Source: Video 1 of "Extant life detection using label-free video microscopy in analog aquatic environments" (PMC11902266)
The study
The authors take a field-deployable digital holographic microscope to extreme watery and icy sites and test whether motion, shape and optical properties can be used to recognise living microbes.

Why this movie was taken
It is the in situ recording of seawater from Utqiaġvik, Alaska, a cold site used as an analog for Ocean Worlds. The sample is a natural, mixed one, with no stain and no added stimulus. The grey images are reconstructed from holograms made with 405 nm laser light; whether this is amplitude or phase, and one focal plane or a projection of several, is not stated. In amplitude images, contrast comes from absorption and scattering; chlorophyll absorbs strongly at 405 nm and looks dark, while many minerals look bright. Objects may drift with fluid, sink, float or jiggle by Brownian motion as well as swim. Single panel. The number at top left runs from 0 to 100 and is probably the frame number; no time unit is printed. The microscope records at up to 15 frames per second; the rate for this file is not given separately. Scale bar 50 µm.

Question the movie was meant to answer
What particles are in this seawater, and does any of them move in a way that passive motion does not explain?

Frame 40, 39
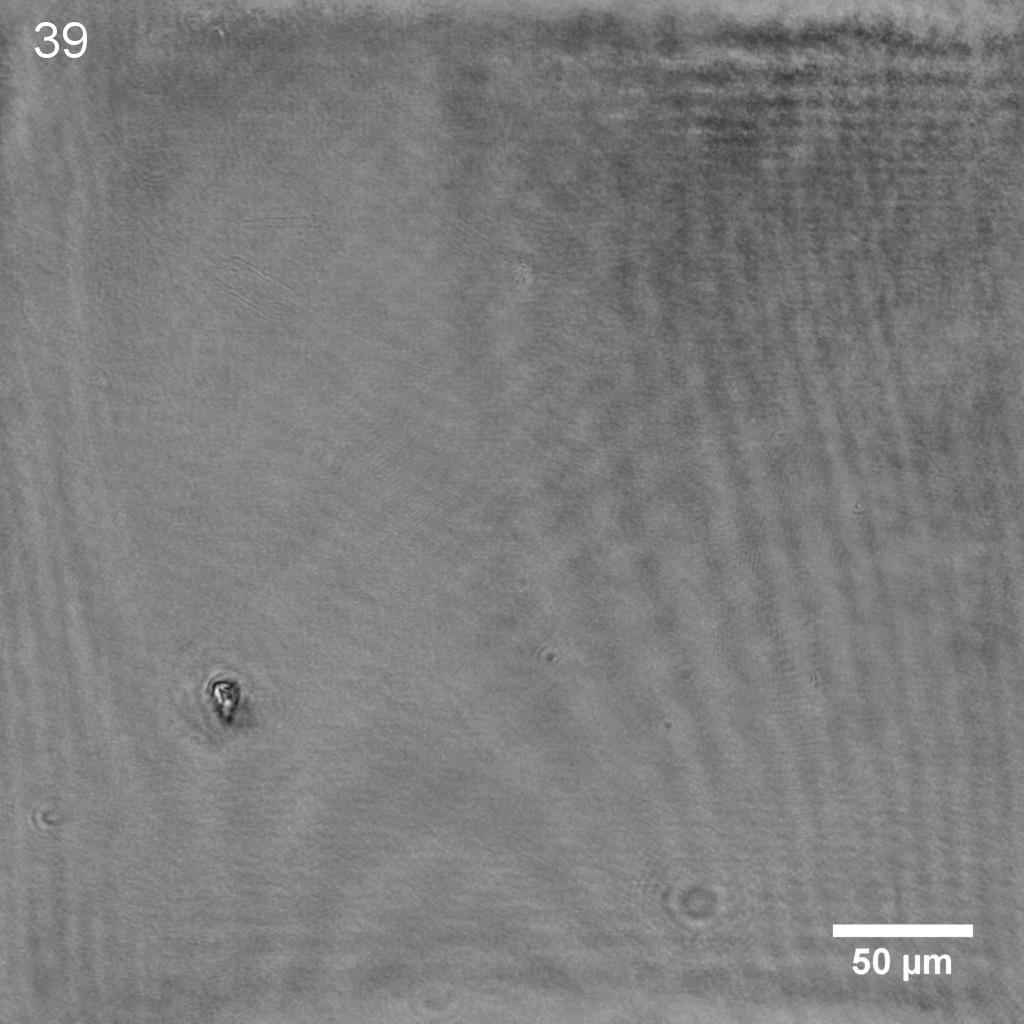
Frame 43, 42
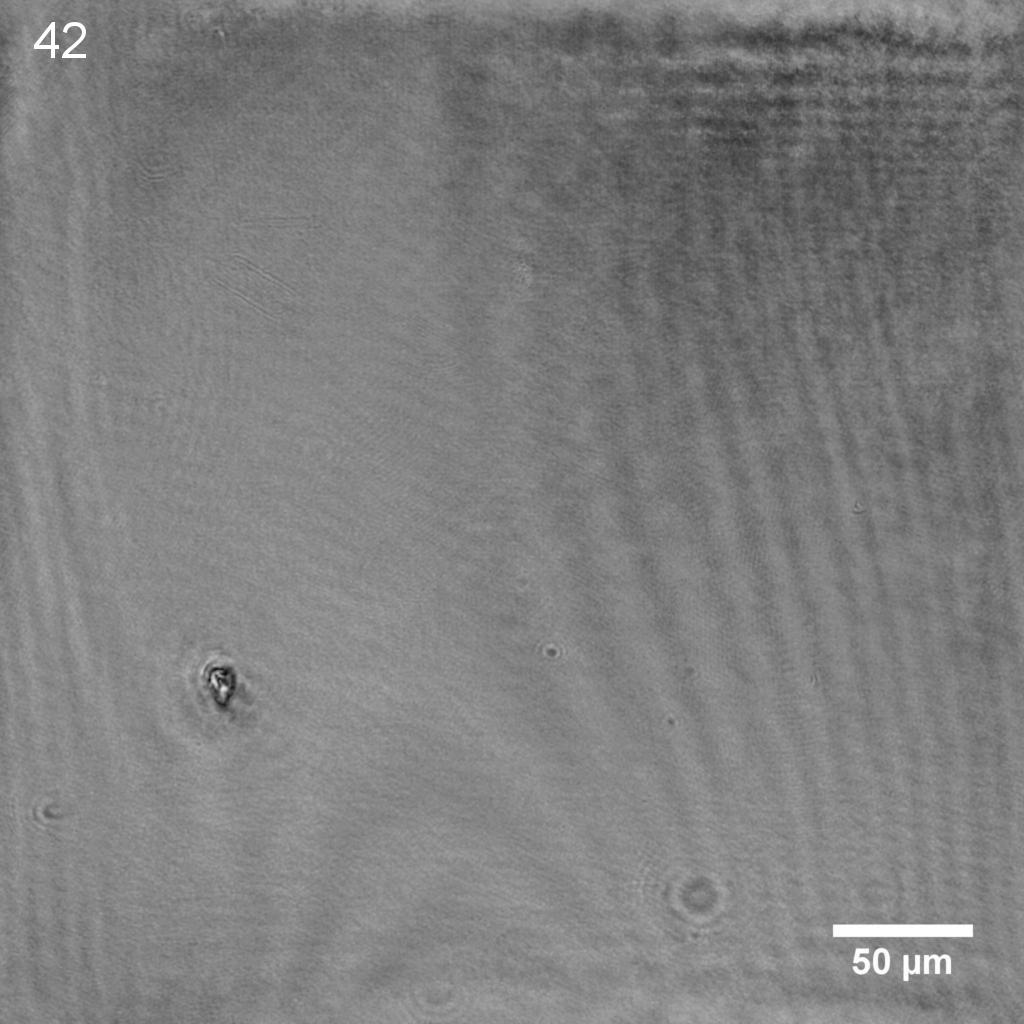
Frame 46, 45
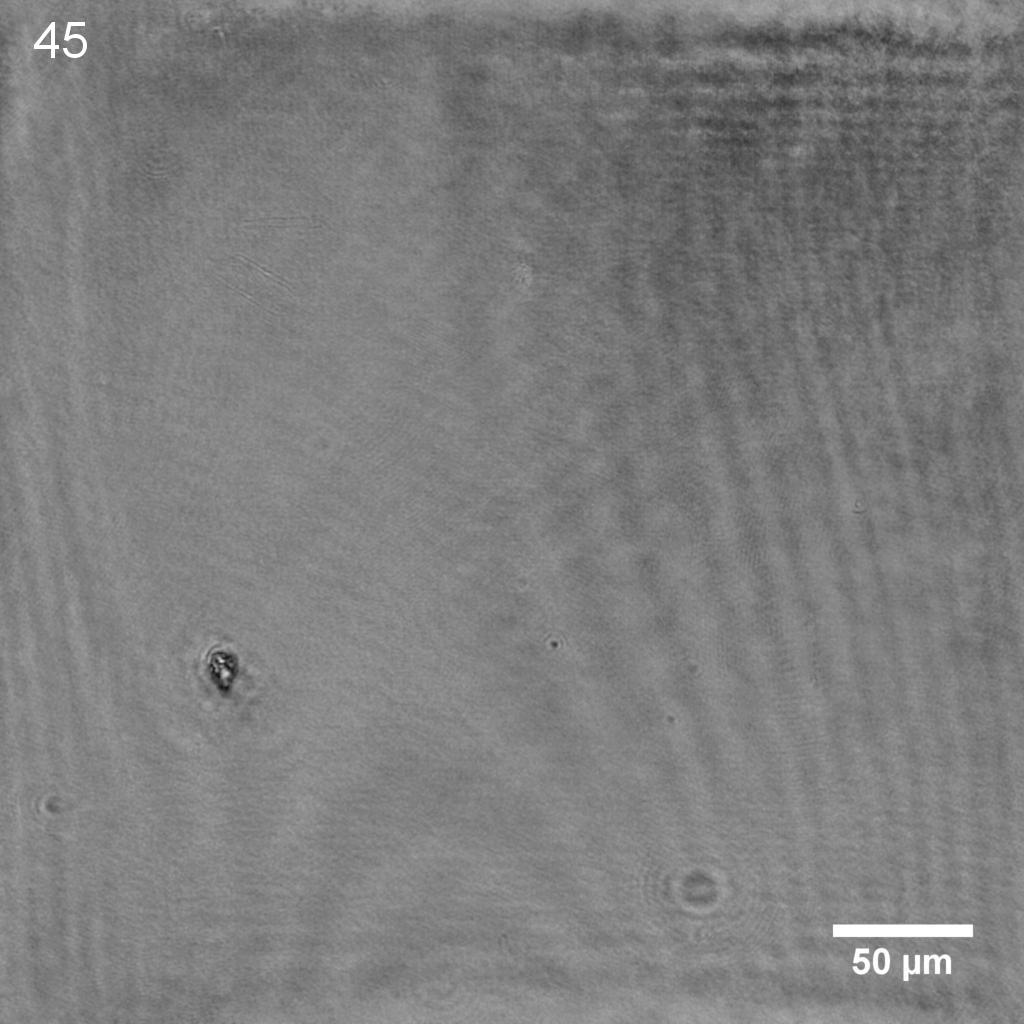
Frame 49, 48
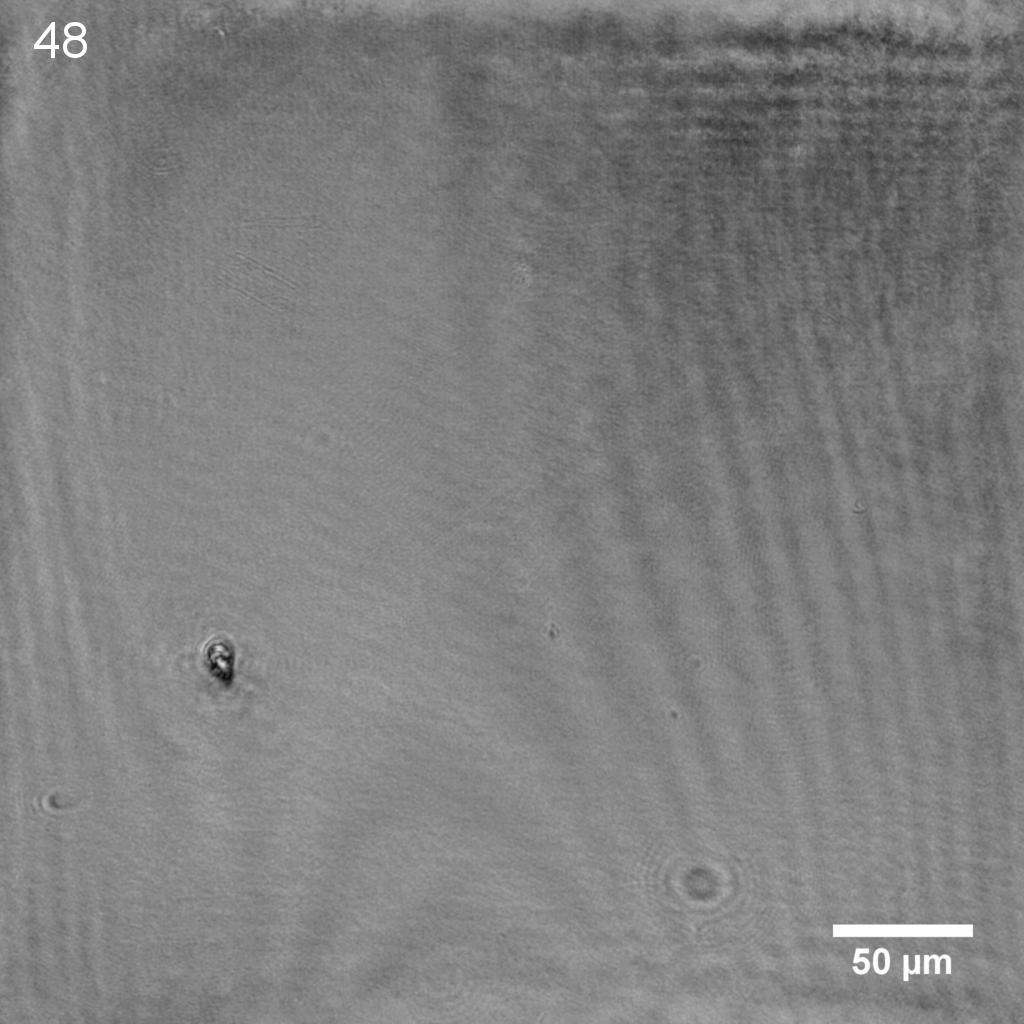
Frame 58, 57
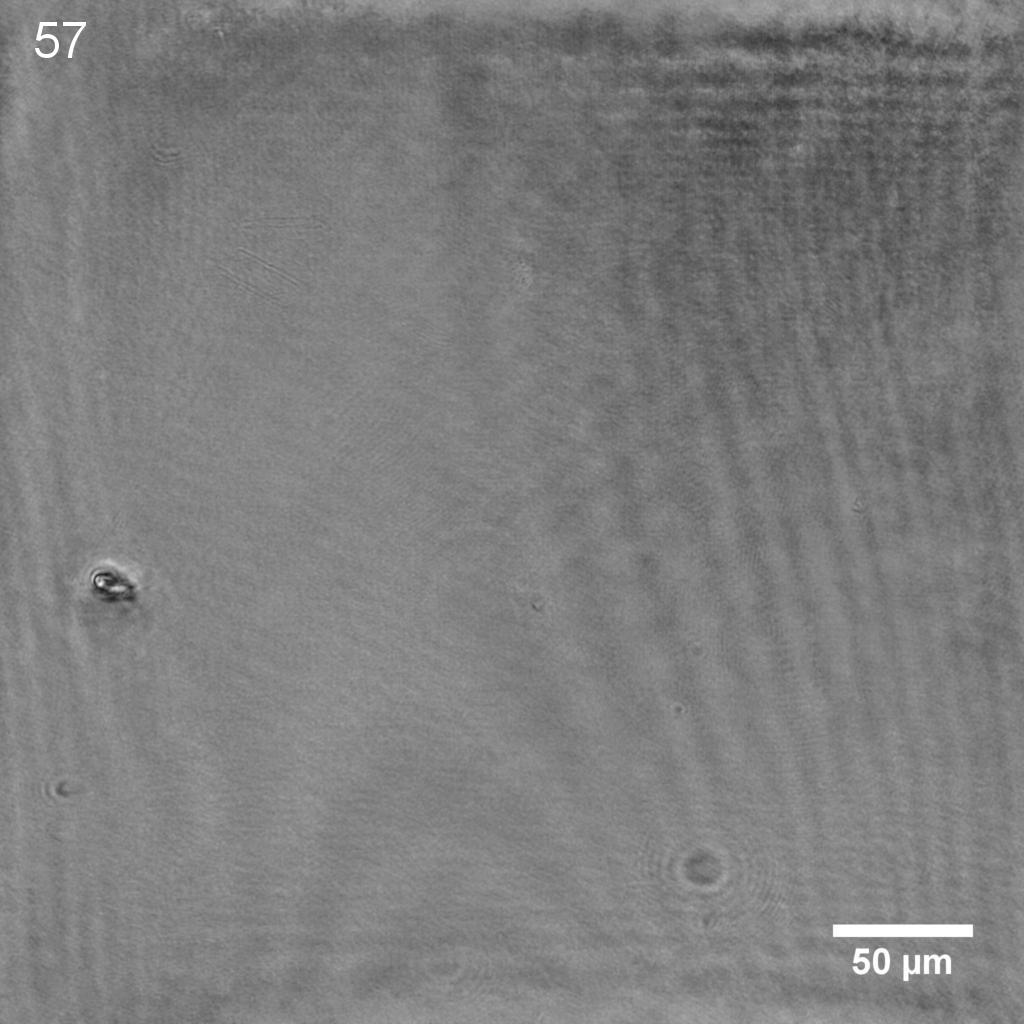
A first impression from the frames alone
Near-pause, sharp reorientation and faster restart in one unstimulated particle. Seen: the excess of this particle's travel over the drifters falls from about seven times to nearly nothing. Its long axis then swings roughly 50° within about two frames, and it runs blunt end first at about ten times the drifters' travel. The new ordinary steps are larger than those before the pause. Known: at low Reynolds number a body stops almost at once without propulsion, so the restart needs renewed propulsion or a local change of flow. Inference: a flagellate run-stop-turn manoeuvre, perhaps search or avoidance. It is one event in one particle, so its cause and typicality are unknown.

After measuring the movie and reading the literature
An Arctic seawater cell stops, turns, speeds off
In one recording, one roughly 17-micrometre tapered particle in untreated Arctic seawater, very probably a living cell, once slowed to barely more than the water's drift, swung its body by about 60-75 degrees, and moved off fast blunt end first, a stop-and-turn already known in swimming algae and zoospores.

What is missing comes first. This is one event in one particle in one movie. Depth, same-depth tracers, a killed control and a repeat were not available, and the attempt to find repeats in other movies gave no output.

The event itself is in the pixels. Between about frames 35 and 48 the large tapered particle slows gradually until its excess travel is no larger than the drift. Its axis then swings 63 degrees in two frames, about 75 in all, and within two or three frames it moves at about nine times the drift, blunt end leading.

The clock is the first danger. The file has a repeated image and several long intervals in which drifters and swimmer jump together. With drifters as the clock, excess speed falls 13.8, 6.9, 4.1, 2.8, 1.6, 1.1 and then rises 6.9, 17.9, 17.3 pixels per unit. One drifter alone gives the same minimum. The restart is clearly faster than most earlier travel but only modestly faster than frames 32-35.

Depth is the second danger. The body keeps its full projected length in the slow phase, which speaks against end-on swimming. Yet sharpness dips by frame 48, and afterwards the body looks shorter in some frames and its contrast area grows, so some tilt or depth change is possible. Refocusing failed on a visibly defocused drifter.

Flow is the third. Four of five drifters carry on unchanged, but one slows in frames 52-63, and another small particle quickens near the restart. None is known to share the cell's depth.

The best reading is an ordinary stop-and-turn by a swimming single-celled eukaryote. Flagella, trigger, search and avoidance are untested. A weaker speed-up with rotation near frames 8-12 suggests changes of pace are normal for this cell; no second stop appears in its presumed wrap-around image.

The paper lists large motile microbes in Utqiagvik seawater, and S7 Fig shows bending 3D tracks from the Barrow ice/ocean interface. The passages I read do not describe this manoeuvre, and the legend mentions only small motile cells. Elsewhere it is well known: the marine biflagellate Heterosigma makes sharp turns with a speed minimum at wall contact, Phytophthora zoospores slow, rotate and recover, and an octoflagellate alga stops spontaneously. What remains new is one untreated Arctic example.

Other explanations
1. Uneven timing creates the pause: about 2%. Skips are real, but the cell's step stays small across the long interval at frame 46, and the pause survives tau correction.
2. Travel along the optical axis during the pause: about 10%. For: sharpness dip, later area rise and shortening; depth never recovered. Against: full projected length in frames 43-48. My refocusing test failed its positive control, returning zero for visibly defocused drifter B; sharpness is not monotonic with simulated defocus.
3. Local flow: about 6%. For: D slows in frames 52-63, C quickens from frame 46. Against: A, B, E and F do not stop and turn. No drifter is known to be at the cell's depth.
4. Passive tumbling debris: about 2%. Against: excess of up to 9.7 times the drift, blunt end leading.
5. Contact with a surface or unseen particle as trigger of true swimming: not excluded, perhaps 10% within the best reading; untested.

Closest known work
Nearest: PMC9586295 (passages opened), Heterosigma akashiwo, a marine biflagellate: random sharp turns in bulk, more near walls; on wall contact speed drops abruptly to a minimum, then rises gradually. Same: speed minimum with sharp turn in a marine cell. Differs: cultured, many cells, flagella seen; here slow-down is gradual, recovery quick, species unknown.
PMC9068220 (passages opened), Phytophthora zoospores: speed drops, occasionally close to zero, body rotates, speed quickly recovers in a new direction. Closest in kinematics; different organism and habitat.
PMC7616082 (passages opened), octoflagellate alga: spontaneous stop, backward shock, run. No shock resolved here.
PMC4728210 (passages opened): same kind of instrument, Greenland brine, motile eukaryotes 15-50 um; no stop-turn in passages read.
PMC11554144 (not opened): run-and-tumble zoospores.
What is left as new: only one untreated example from Utqiagvik seawater.

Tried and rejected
Numerical refocusing from the displayed image: failed its positive control. Sharpness ratio as depth gauge: not monotonic, and its changes do not favour a constant-depth reading. Automatic track of C lost the particle; hand anchors used instead. Axis sizes in frames 55-59 include the halo and were not used. The object at the right edge from frame 66 was taken as a wrap-around image of the same cell: excess 6.7-15.7 px/tau, smooth bend, no second stop; identity is inference. If it is the same cell, this counts against frequent stops. Joint tracking of S2, S3, S4 and S11: no output. Earlier statement that no drifter changed was too wide: D slowed in frames 52-63.

